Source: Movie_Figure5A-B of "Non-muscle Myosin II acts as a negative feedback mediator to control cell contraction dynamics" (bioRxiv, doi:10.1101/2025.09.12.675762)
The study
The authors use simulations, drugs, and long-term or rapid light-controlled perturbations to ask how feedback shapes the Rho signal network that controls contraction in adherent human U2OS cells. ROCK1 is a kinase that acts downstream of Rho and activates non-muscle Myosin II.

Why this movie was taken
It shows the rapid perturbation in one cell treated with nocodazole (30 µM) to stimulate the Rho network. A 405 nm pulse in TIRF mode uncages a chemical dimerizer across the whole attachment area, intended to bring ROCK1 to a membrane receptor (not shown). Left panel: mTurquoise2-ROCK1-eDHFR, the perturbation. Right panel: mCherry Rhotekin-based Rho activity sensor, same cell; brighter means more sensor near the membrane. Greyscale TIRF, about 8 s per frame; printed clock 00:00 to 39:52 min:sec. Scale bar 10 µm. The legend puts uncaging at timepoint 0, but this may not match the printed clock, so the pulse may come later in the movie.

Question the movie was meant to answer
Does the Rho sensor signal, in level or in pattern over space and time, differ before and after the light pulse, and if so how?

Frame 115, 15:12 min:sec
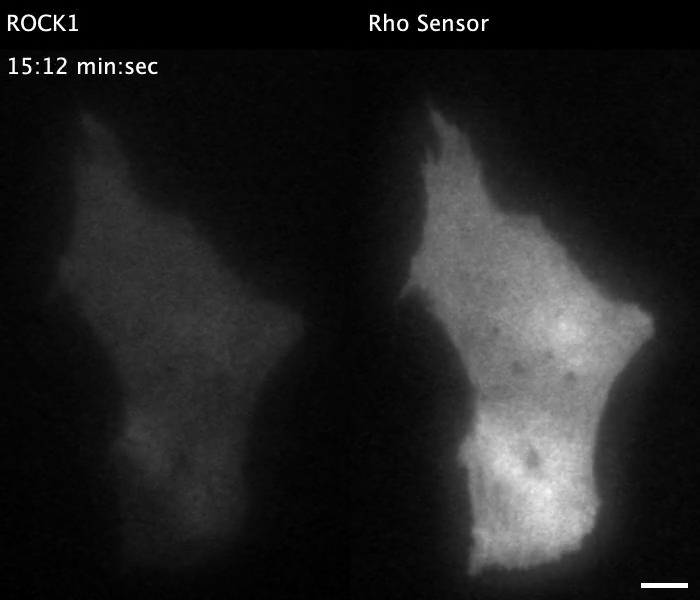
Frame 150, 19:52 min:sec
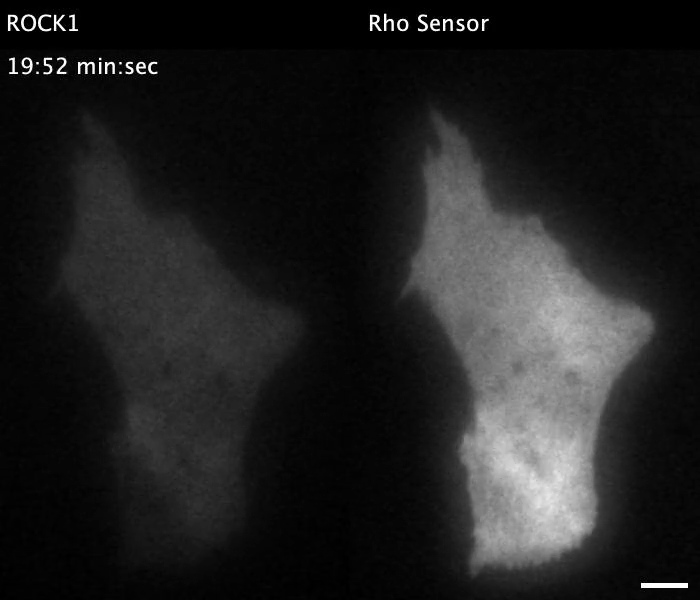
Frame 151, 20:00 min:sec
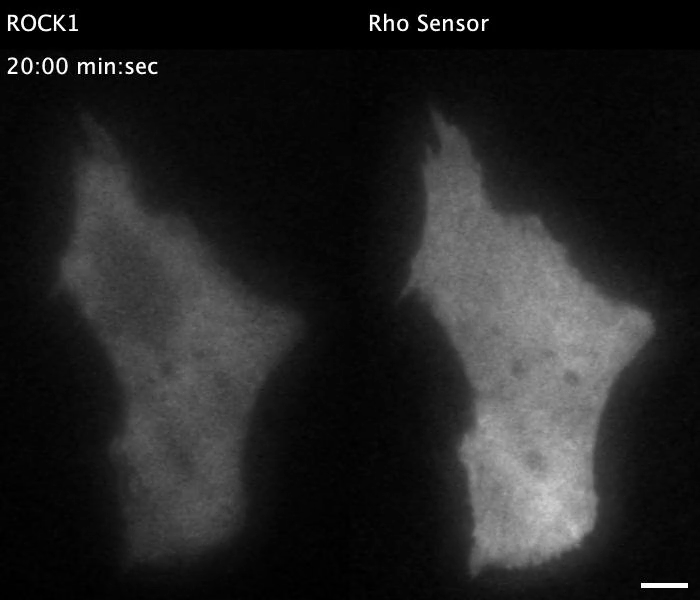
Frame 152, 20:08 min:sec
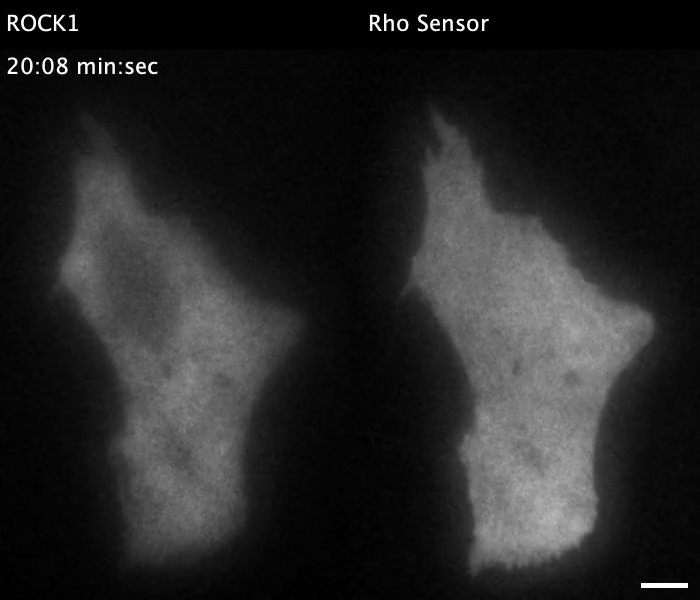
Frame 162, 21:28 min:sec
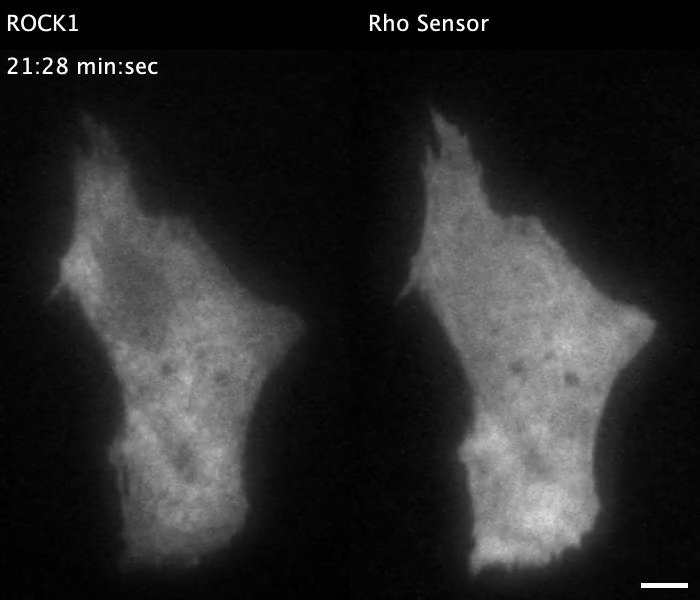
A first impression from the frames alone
Forced ROCK1 recruitment flattens the Rho sensor within one or two frames, before Myosin II is expected to gather. Seen: Rho patches visible at 19:52 lose contrast at 20:00–20:24 as ROCK1 rises, while the quiet tapered half barely changes (notes 5 and 6). Known: actomyosin-linked inhibition usually takes tens of seconds or more, and in the companion movie Myosin IIa gathers about a minute after tethering. Inference: a fast arm may act before myosin accumulates, such as a ROCK1 substrate that limits a GEF or activates a GAP. Tethered ROCK1 could instead occupy Rho-GTP and mask it from the sensor. A third option is that the TIRF 405 nm pulse bleaches or photoswitches membrane-bound mCherry, which exchanges more slowly at active sites. The continued fall after the first frame and the recovery over minutes make a pure bleach less likely.

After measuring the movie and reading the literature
Rho sensor patches fade as ROCK1 arrives
In one cell, when light pulls the kinase ROCK1 to the membrane, bright patches of a Rho sensor lose about half their contrast within 16 seconds, in step with ROCK1 arrival and, judged against a different cell, before Myosin II visibly gathers; whether Rho is truly switched off or only hidden from the sensor is untested.

First, what cannot be said: no file here separates real Rho inactivation from hidden Rho. That needs tethered ROCK1 with a broken Rho-binding domain or kinase, or a Rho readout ROCK1 cannot displace. The Myosin comparison is between two single cells.

What is seen, in 1 of 1 Rho-sensor cell: Rho patches fade as light tethers ROCK1. The pattern keeps 68%, 50% and 48% of its contrast in the first three frames, or 71%, 53% and 51% with a held-out predictor. Bright membrane loses 23%, dim membrane 4%; 107 of 141 bright blocks fall further than ever before in this movie, against 4 of 31 dim ones. The largest natural pattern loss is 0.26, against 0.52 here. Thirty-four bright blocks and the mid region stay within their natural range.

Timing: Rho loss is 60%, 95% and 99% complete at 47%, 80% and 90% ROCK1 recruitment. In the Myosin cell, interior Myosin is within about 1% of baseline at 40-75% recruitment and passes 3 SD only at 84%, 24-32 s after the start. A looser mask gives +2% at frame 38. So most Rho loss precedes clear Myosin accumulation, by perhaps 10-20 s, not minutes. Myosin already present could be activated sooner.

The flattening is transient. By frames 270-300 mean and contrast equal the pre-pulse values while ROCK1 is highest. This speaks against simple lasting masking, and equally against lasting inhibition in this cell.

Light damage is unlikely: no drop without dimerizer (n >= 18 cells, Fig 5E-F). A 1-2% dip in mCherry-Myosin exists, too small to matter. mCherry-actin falls 14-17% almost evenly, so part of the quiet-area Rho drop may be nonspecific.

I favour masking (about 38%): ROCK1 and sensor both bind Rho, kinetics saturate without lag, and loss scales with patch brightness. Recovery, the weak link to local ROCK1, and the companion paper's finding that RBD-PHC1 fragments do not suppress pulses count against it. Early Myosin activation (25%) and a Myosin-independent brake (18%) remain.

The paper reports and plots the immediate drop, in this cell and on average about 5%, and credits Myosin. What is left as new is the patch grading and the order of events. A ready test: the companion study's tethered ROCK1-delta-PHC1 reaches the membrane equally but recruits little Myosin. If the Rho sensor still dips, accumulated Myosin is not the cause.

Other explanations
(1) Fast activation of Myosin already in place, before visible accumulation: about 25%. FOR: the authors' model; a small Myosin rise is detectable at 24-32 s. AGAINST: in file10 Myosin is -1.1%, +0.5%, +0.8% at 40, 62, 75% ROCK1 recruitment, a different cell not stated to be on nocodazole; authors' own delay is 30-40 s. Accumulation is not activation, so not excluded. (2) Real, Myosin-independent Rho inactivation by a ROCK1 substrate: about 18%. FOR: kinase-containing ROCK1 suppresses pulses. AGAINST: no lag seen, no such arm identified in the papers read, full recovery. (3) 405 nm photophysics: about 6%. AGAINST: no change without dimerizer, n >= 18 cells (Fig 5E-F), loss continues after the first frame. FOR: Myosin interior does dip -1.6% (z -3.4) and -1.1% at the pulse, so a 1-2% shared dip is real; it cannot give 24%. (4) Chance collapse or focus: about 3%. (5) General mCherry loss by crowding or membrane distance: about 10%. FOR: mCherry-actin falls 14-17% nearly evenly by brightness, within about a minute; this may explain the 4% quiet-area Rho drop, not the grading.

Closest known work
Nearest: the source preprint (opened): same drop, called basal, credited to Myosin. Left as new: in 1 cell, patch-graded loss (23% vs 4%), no lag to ROCK1, and the timing comparison with Myosin. PMC13646499 (passages opened): companion ROCK1 study; ROCK1 reaches Rho zones within seconds; tethering ROCK1 or its mutants is read out with Myosin, not Rho, in the passages seen; tethered ROCK1-delta-PHC1 recruits little Myosin. PMC7710677 (passages opened): tethered GEF-H1 raises Rho in seconds, Myosin over minutes. PMC8445605 (passages opened): warns that Rho sensors may compete with effectors, not ROCK1 displacing the sensor. PMC12048676 (passages opened): effectors retain Cdc42. PMC10830128 (passages opened): ezrin-ARHGAP18 loop, separate from ROCK. PMC12984664 (search opening only): MRCKalpha suppresses GEF-H1/RhoA. Not accessible: published version, Graessl 2017.

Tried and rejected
Regression to the mean (held-out predictor gives the same result). Focus/gain flicker: affects both channels at 144, 146, 162, 163, not at the pulse. Duplicate frames: none. Uniform bleach: loss is graded. Corrections to my first draft: I had said Myosin stays within 1% of baseline until about 40 s and gave 0.1-0.6% of final rise at 40-84% ROCK1. Recomputed over the interior: -1.6% dip at frame 36, +0.5% at 38, +1.5% at 40 (z 3.2), +5.2% at 42; -0.2 to +0.3% of its final rise at 40-84% ROCK1. A looser interior mask shows +2.0% already at frame 38. By block, 5 of 95 exceed 3 SD at frames 38-39, 11 at 40, 37 at 42, 47 at 43. I had also said that mCherry-Myosin does not dip; it does, by 1-2%. I had called recovery partial; overall mean and contrast recover fully, though the original pattern does so only to 0.75 by frame 199. Saturated Myosin edge (22%) not used.

